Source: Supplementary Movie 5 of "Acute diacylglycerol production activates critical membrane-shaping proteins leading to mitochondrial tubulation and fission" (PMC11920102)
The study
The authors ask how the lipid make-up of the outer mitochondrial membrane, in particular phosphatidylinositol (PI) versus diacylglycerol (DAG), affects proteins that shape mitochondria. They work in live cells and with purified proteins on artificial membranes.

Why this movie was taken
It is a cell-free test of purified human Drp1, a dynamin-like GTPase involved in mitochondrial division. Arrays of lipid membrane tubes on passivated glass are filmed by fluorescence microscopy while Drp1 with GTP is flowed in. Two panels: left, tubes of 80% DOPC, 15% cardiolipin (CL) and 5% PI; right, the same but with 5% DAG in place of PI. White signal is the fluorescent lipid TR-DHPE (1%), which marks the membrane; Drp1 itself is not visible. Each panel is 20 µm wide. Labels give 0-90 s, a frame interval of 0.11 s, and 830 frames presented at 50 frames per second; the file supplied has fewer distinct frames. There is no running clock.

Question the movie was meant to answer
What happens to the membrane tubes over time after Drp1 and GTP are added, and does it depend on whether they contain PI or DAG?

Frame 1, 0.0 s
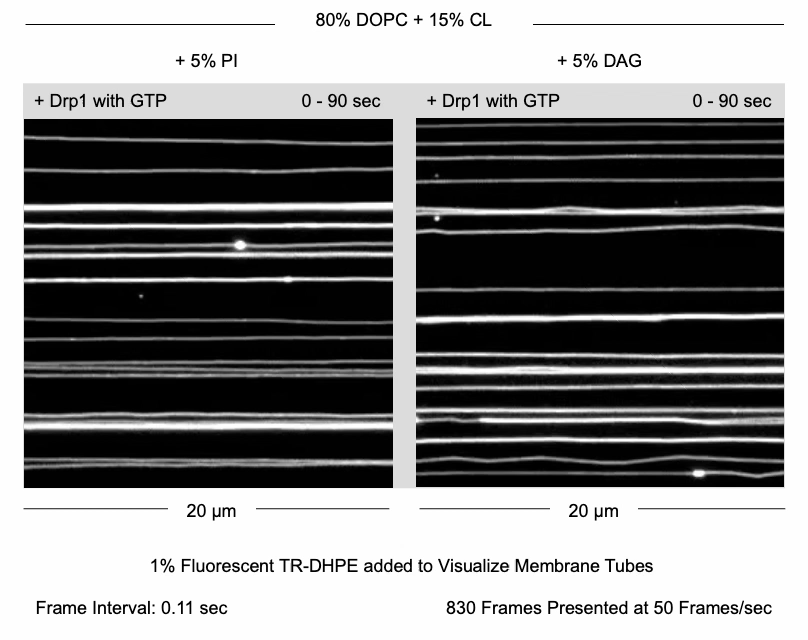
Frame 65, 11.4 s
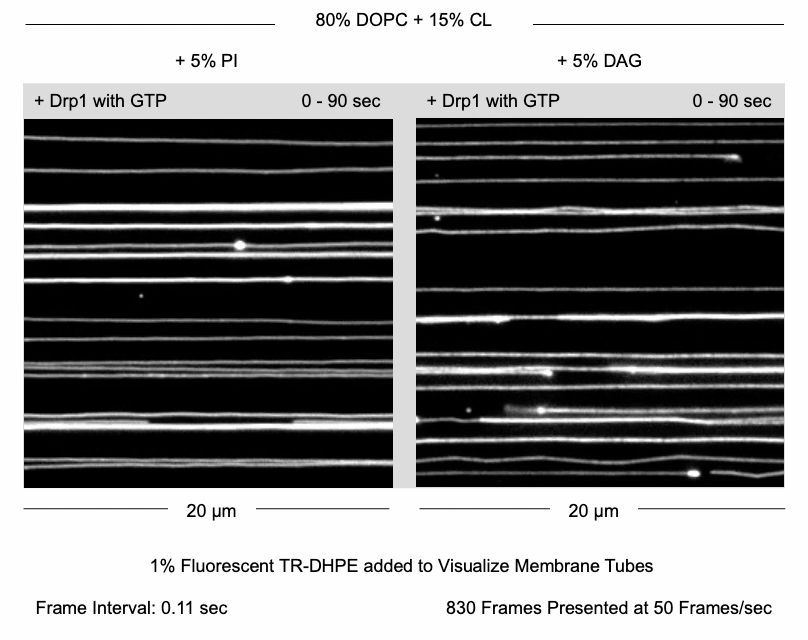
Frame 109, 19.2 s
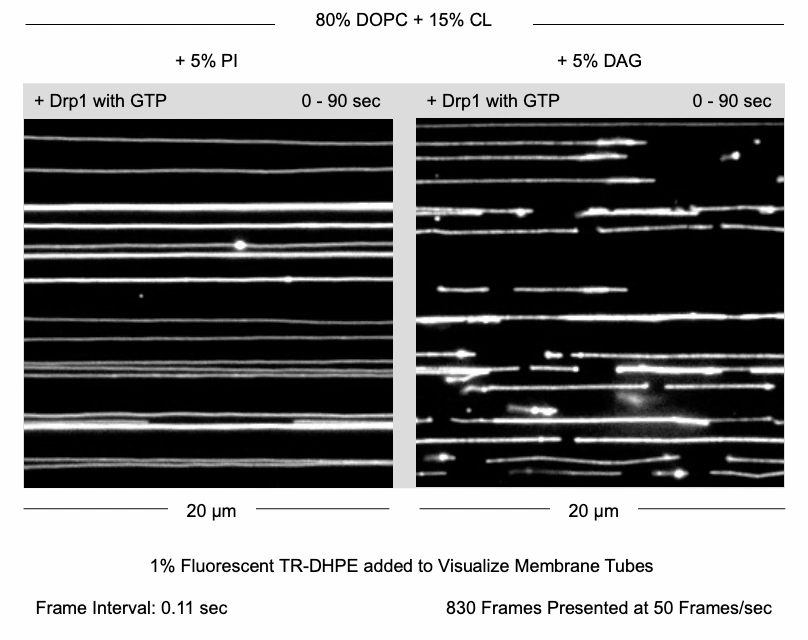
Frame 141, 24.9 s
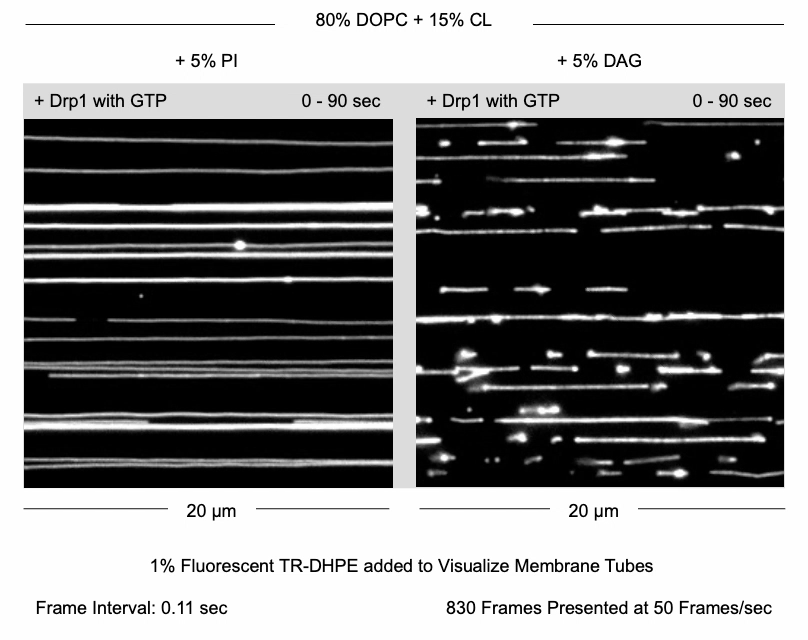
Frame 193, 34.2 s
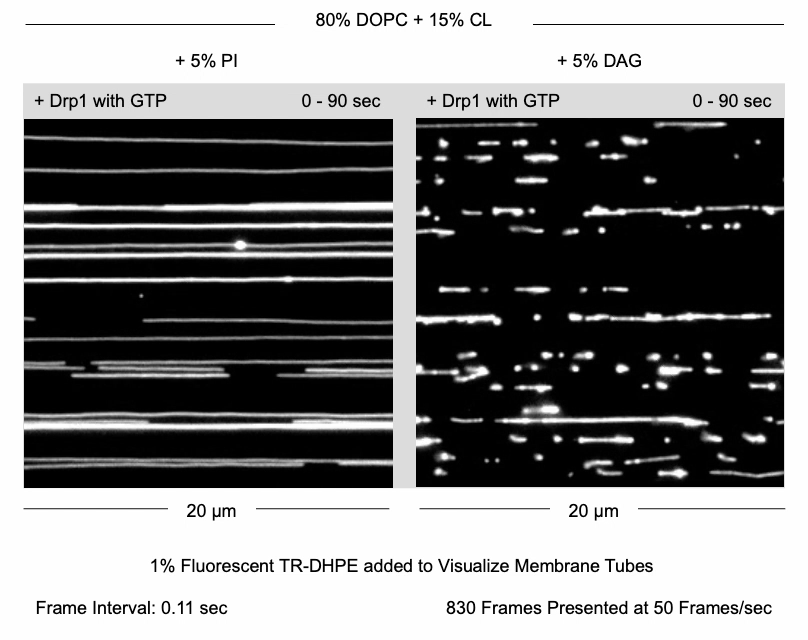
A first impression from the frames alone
Swapping 5% PI for 5% DAG turns sparse late breakage into near-complete fragmentation, yet PI does not fully protect. Seen: nearly every DAG tube is interrupted by 19.2 s and mostly spots and stubs remain by 45.5 s. The PI array has one gap at 19.2 s, gains sparse cuts from about 25 s, and keeps most of its line length at 90 s. Known: Drp1 binds cardiolipin, and cardiolipin is 15% in both arrays. Inference: a minor lipid sets how far Drp1 gets, by blocking assembly (PI), by easing bilayer breakage (DAG), or both. PI adds negative charge yet its tubes break less, so more charge alone does not explain the result.

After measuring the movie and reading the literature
Diacylglycerol speeds Drp1 cutting of membrane tubes
In one filmed field each, all 16 tube lines with 5% diacylglycerol were cut by the mitochondrial division protein Drp1 within 30 seconds, against 3 of 16 with phosphatidylinositol; the source paper reports this contrast, and its control with neither lipid suggests diacylglycerol helps rather than phosphatidylinositol protecting.

Drp1 is the GTPase that pinches mitochondria. Here it is flowed over membrane tubes in which 5% of the lipid is either phosphatidylinositol (PI) or diacylglycerol (DAG). What cannot be tested here comes first: the movie has one field per lipid, no tubes with neither lipid, no no-GTP or no-protein panel, and no visible Drp1. It shows a difference, not a cause.

Seen. With DAG, 14 of 16 lines are interrupted at 19.2 s and 16 of 16 at 30 s; coverage falls to 29% at 45.5 s and 18% at 90 s. With PI, 0 of 16 main lines are interrupted at 19.2 s, 3 at 30 s and 10 at 90 s, with 83% coverage left. Three thresholds agree; aligning each panel to its own first gap leaves about a tenfold difference in gap number after 40 s; lines of similar brightness still differ, 36.6 s against 15.3 s to first cut. Bleaching and splicing do not explain it.

Two measurements go against the reader's wording. Bright PI lines can be bundles that hide a cut strand, so about 13 of 16 PI lines have some break by 90 s. And the earliest break of all, at about 1.8 s, is in the PI panel. PI has few cuts per line; it does not have few lines hit.

Cause, from the paper. The reader left open whether PI blocks, DAG helps, or both. Tubes with neither lipid behave like PI tubes at the 10-minute end point at every cardiolipin level, while DAG shifts the curve (Fig 4a). More Drp1 sits on DAG tubes, except the widest at 15% cardiolipin (Fig 4d). Pre-bound scaffolds are narrower and cut in 8.4 s, not 14.2 s. Tube radii match (Fig 5c). So DAG helps and PI looks neutral. A slowing by PI at 15% cardiolipin remains untested because the end point is saturated there. Charge alone was already excluded by PMC4103857.

Controls are indirect: DAG tubes stay whole with EndoB1 and no Drp1, at 5% cardiolipin, and with EndoB1 plus Drp1. Onset varies between runs (Supp Fig 11f).

Nothing new is left. This is a main stated result of the source paper, plotted in Figs 4 and 5. The nearest separate paper opened, PMC6286342, had shown Drp1 severing cardiolipin tubes with some left uncut.

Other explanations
1. PI blocks assembly. Against: +PI and none coincide, including at unsaturated 10% CL. Main cause 5%; a small kinetic effect at 15% CL is untested.
2. Calibre differs between panels. Against: population radii 15.6±5.1 nm (n=132) and 16.2±5.3 nm (n=168) (Fig 5c); brightness-matched lines still differ. For: this field's radii are unknown. 3%.
3. Later protein arrival or lower dose in the PI field. For: no flow clock; Supp Fig 11f DAG tubes start breaking only at roughly 45 s. Against: onset-aligned counts still differ about 10-fold; earliest break is in PI at 1.8 s, though it may be unrelated; pre-bound scaffolds differ too. May shift onset; 6% as main cause.
4. DAG tubes break without Drp1 or from light. Against: DAG tubes intact with EndoB1 and no Drp1 (Fig 7d), with DAG sensor (Supp Fig 8d), with Drp1/GTP at 5% CL, and for 270 s with Drp1/GTP plus EndoB1. For: no bare no-protein time-lapse found; the EndoB1 coat may stabilise; Methods warn of light-induced protein oxidation. 3%.
5. Charge alone. Against: anionic PI leaves the end-point curve at the neither-lipid level; charge-matched PI does not replace CL.

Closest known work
PMC11920102 (source, opened): same movie, same conclusion, plotted, with binding and constriction data; nothing in the finding is left as new apart from my per-line counts and the note on bundles. 
PMC6286342 (opened, passages), the nearest separate paper: Drp1 alone constricts and severs CL tubes, some stay uncut, fission falls with starting radius; same kind of assay, but no PI/DAG comparison in the passages read. 
PMC4103857 (opened, passages): Drp1 binds CL about 18-fold more potently than PI, and charge-matched PI does not replace CL for binding or GTPase activity; no tube fission. 
PMC5587723 and PMC6667475: seen in search only, not opened.

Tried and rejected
Ridge coverage alone (misses cuts inside PI bundles; supplemented by windowed intensity). Total fluorescence (clipping, retraction). Calibre from display brightness (clipped; crude match only). 'Bright PI tubes resist': 3 of the 6 brightest lines lose a strand. Delayed start as main cause: onset-aligned counts still differ about 10-fold. Movie 11 as control: wrong geometry, EndoB1 added. Searches showed no separate paper on DAG and Drp1 tube fission.

